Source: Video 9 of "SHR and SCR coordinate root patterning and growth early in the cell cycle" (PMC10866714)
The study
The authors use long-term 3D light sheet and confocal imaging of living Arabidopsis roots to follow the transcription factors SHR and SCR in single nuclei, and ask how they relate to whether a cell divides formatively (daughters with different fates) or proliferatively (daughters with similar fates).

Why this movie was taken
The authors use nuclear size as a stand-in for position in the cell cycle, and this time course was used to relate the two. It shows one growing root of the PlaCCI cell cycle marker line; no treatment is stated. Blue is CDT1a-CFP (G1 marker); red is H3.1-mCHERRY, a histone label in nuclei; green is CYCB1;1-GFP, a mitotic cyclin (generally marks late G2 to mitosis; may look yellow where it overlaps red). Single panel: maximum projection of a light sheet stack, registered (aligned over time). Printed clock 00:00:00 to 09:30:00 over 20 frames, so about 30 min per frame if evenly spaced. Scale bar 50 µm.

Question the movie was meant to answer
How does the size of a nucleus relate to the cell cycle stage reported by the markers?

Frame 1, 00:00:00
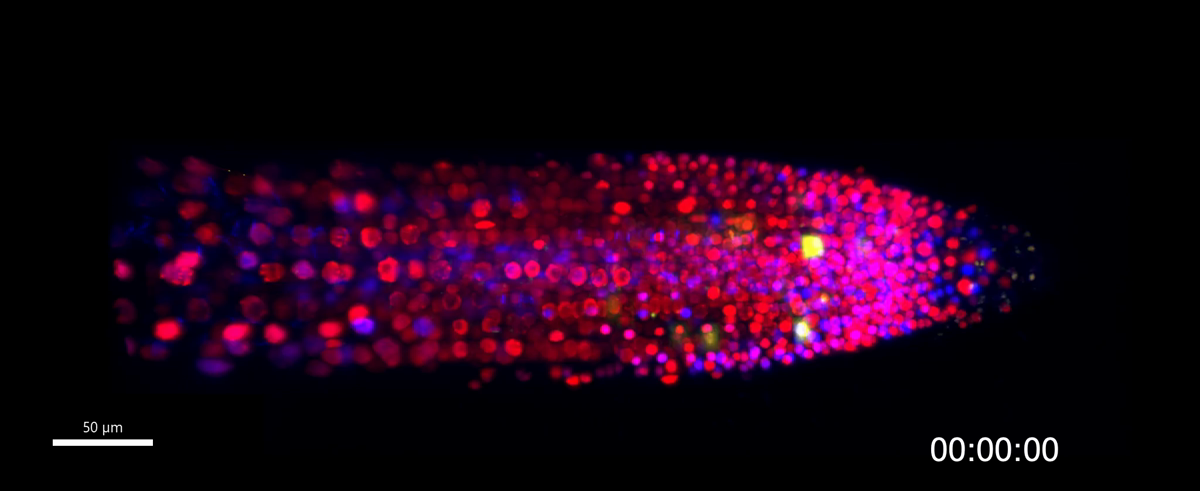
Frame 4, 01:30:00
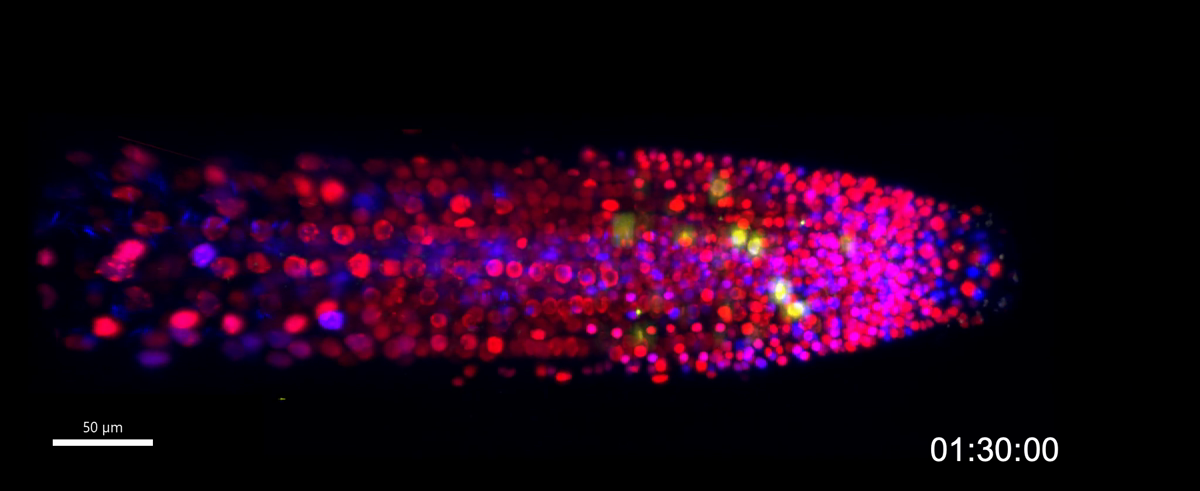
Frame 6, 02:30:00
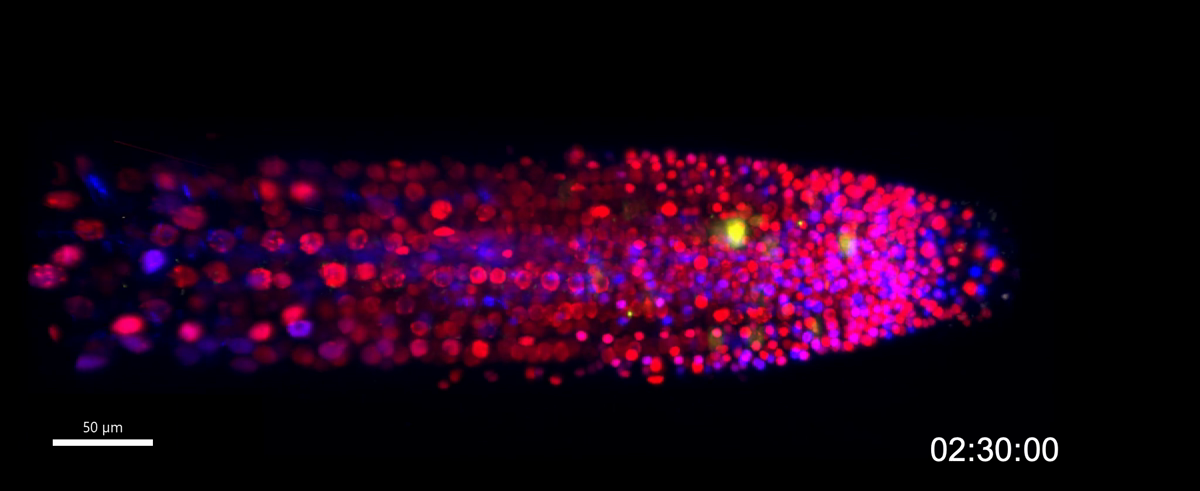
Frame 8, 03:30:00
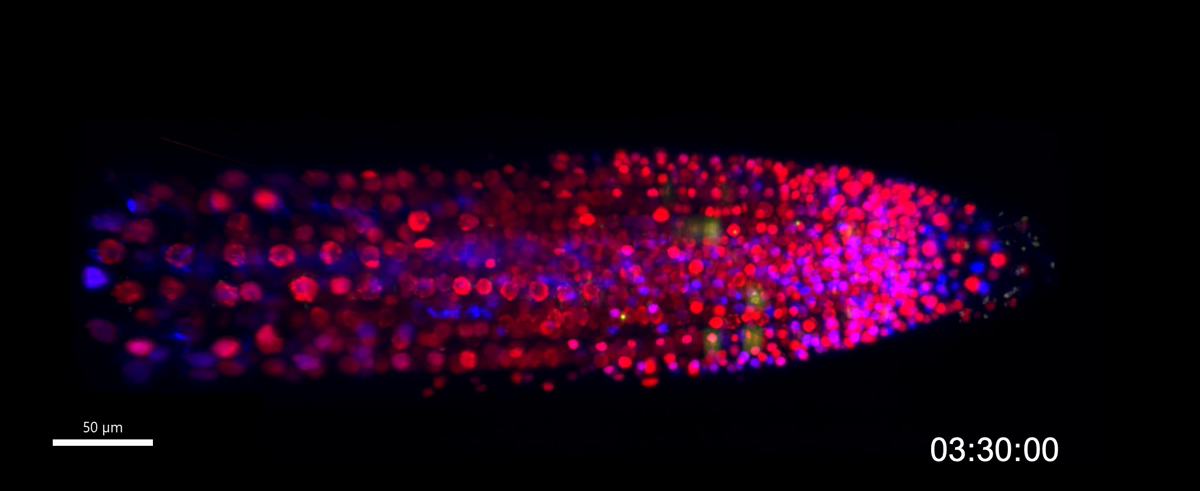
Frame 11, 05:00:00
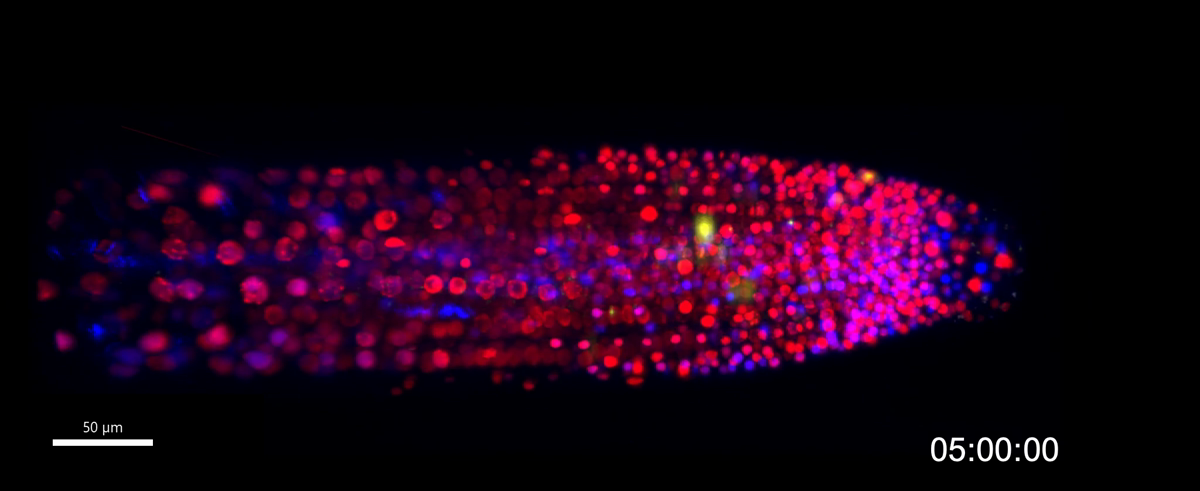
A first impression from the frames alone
A neighbouring pair holds a stable H3.1-rich, CDT1a-negative, CYCB1;1-negative state for the whole movie while its cells elongate. Seen: two adjacent nuclei stand out from their row by brighter H3.1 and can be followed in nearly every frame. Their spacing grows from roughly 9 to 17 µm, yet neither clearly gains CDT1a or CYCB1;1. Older nuclei farther shootward in about the same row switch CDT1a on and off in this period. Known: H3.1 without CDT1a or CYCB1;1 fits S or early G2. Inference: the pair may be sisters sharing a long G2-like hold, slow endocycle S phase, or exit with H3.1 retained. These are among the few nuclei trackable throughout, so their 3D volumes could test size against an unchanging marker state. The earlier notes do not describe them.

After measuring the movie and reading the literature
Paired root nuclei gain G1 marker, undivided
Two neighbouring nuclei leaving the growth zone of one root look fixed in one state for about eight hours, but one clearly and the other probably then light up with the G1 marker without dividing, as four nuclei ahead of them in the same row also do.

DNA synthesis was not measured and the movie is a projection, so the cause below is inferred.

Cells leaving the Arabidopsis root meristem stop dividing but keep copying DNA, and their nuclei and cells enlarge. The first reader read two adjacent, histone-bright nuclei here as frozen: H3.1 high, CDT1a and CYCB1;1 absent for 9.5 h while the cells lengthen.

Much of the description holds for both nuclei. They can be followed, their spacing grows from 9.4 to 18.4 um, they are brighter in H3.1 than the next two nuclei rootward, and neither shows CYCB1;1. The stretching is not special: another pair in the row also doubles its spacing.

The key claim fails. In the rootward nucleus, blue contrast is -3 +/- 10 for seventeen frames and then +30, +49 and +68, with the blue ending at the red nuclear edge. The shootward nucleus rises to +53, in the last frame only. So the switch is clear in one of two nuclei and probable in the other. Several measurements weaken it. Background blue is as strong in 3% and 11% of nearby places, jointly 1.6%, uncorrected for frames. Blue over two neighbours swings as widely. The shootward nucleus also lies over blue in frames 1-5 and 8-10; its shape suggests overlap, but a first CDT1a period is not excluded. Crosstalk and display scaling are poor explanations: most equally red nuclei stay low and mean blue is flat. Red is clipped, so 'stable H3.1' cannot be measured. The nuclei grow about 1.8-2.0-fold in volume if spherical, so they do not test size against an unchanging state.

The row itself gives the best test. Four of four tracked nuclei shootward of the pair gain CDT1a during the movie without dividing or showing clear green; two of them begin histone-bright and CDT1a-negative, and one rises from about 0 to +186. Some of these tracks have brief overlaps or end early.

The simplest account is one endocycle step: S or G2, nuclear growth, then a new gap phase with CDT1a and no mitosis. Nearest opened paper: fixed-stage ploidy rises from 4C to 8C in this zone in root hair files. The reporter logic is also known.

The source paper's text, Fig. 3d, Extended Data Fig. 6a and Methods treat cells completing mitotic cycles; Extended Data Fig. 3 and Supplementary Fig. 2 do not show this. What is left is live timing in six nuclei of one row in one root. The close timing of the pair is one event and supports no claim of coordination.

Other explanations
1. Long stable G2-like hold, or exit with H3.1 retained, for the whole movie (first reader): about 10%. For: about 8 h without clear change in B. Against: B's late CDT1a, nuclear growth, 4 of 4 row nuclei switching. A G2-like hold before the switch, or a slow endocycle S phase, remains possible and is part of the reader's own list.
2. Late blue is overlap from stele or other nuclei: about 12%. For: the shift test (joint 1.6% in frame 20, uncorrected), blue swings over N1 and N2. Against: blue follows B's outline over three frames; the same gain in F is large and nucleus-filling.
3. Red-to-blue crosstalk or display rescaling: about 2%. Against: the same nuclei are equally red and blue-negative earlier, nine of ten frame-20 controls are low, mean blue is flat.
4. Missed brief mitosis: about 1%. Against: one nucleus each, smooth spacing, no green.
Whether A and B are sisters is undecidable; they are separate in frame 1.

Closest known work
Nearest opened: PMC12362249: wild-type Arabidopsis root hair-file cells are 4C before the transition zone, 8C within it and 16C in the elongation zone. Same: place, enlargement, replication without division. Differs: DNA content by stage, no live CDT1a or H3.1 in the passages read. Left as new: only live marker timing in six nuclei of one row.
PMC12227204 (opened): PlaCCI logic (CDT1a in G1, H3.1 loaded in S in dividing and endocycling cells, evicted after the last replication) and mention of a switch to another endoreduplication round, citing a Desvoyes 2019 preprint. Differs: Medicago nodule cells that lose H3.1.
PMC10760015 (opened): long PlaCCI light sheet movies of Arabidopsis roots, G1 and G2/M durations. Differs: meristem and regeneration in the passages read.
PMC7600056 (opened): summarises Otero 2016, H3.1 eviction in the last cycle of cells leaving the meristem.
Not readable: Bhosale 2018, PMC6241279; a guessed id, PMC4944411. Otero 2016, Desvoyes 2020 and Echevarria 2021 were not opened, so live CDT1a endocycling may already be shown there.

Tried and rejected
Template tracking alone drifted 5-9 px in frames 1-3 and failed at the frame 19-20 jump; replaced by disc refinement and hand seeds. Red brightness over time rejected because of clipping. Crosstalk and rescaling tested and rejected. Added on review: rigid-shift test of the pair, which supports B more than A, and tracks of four row nuclei. Not possible: 3D overlap, DNA content, sister relation.

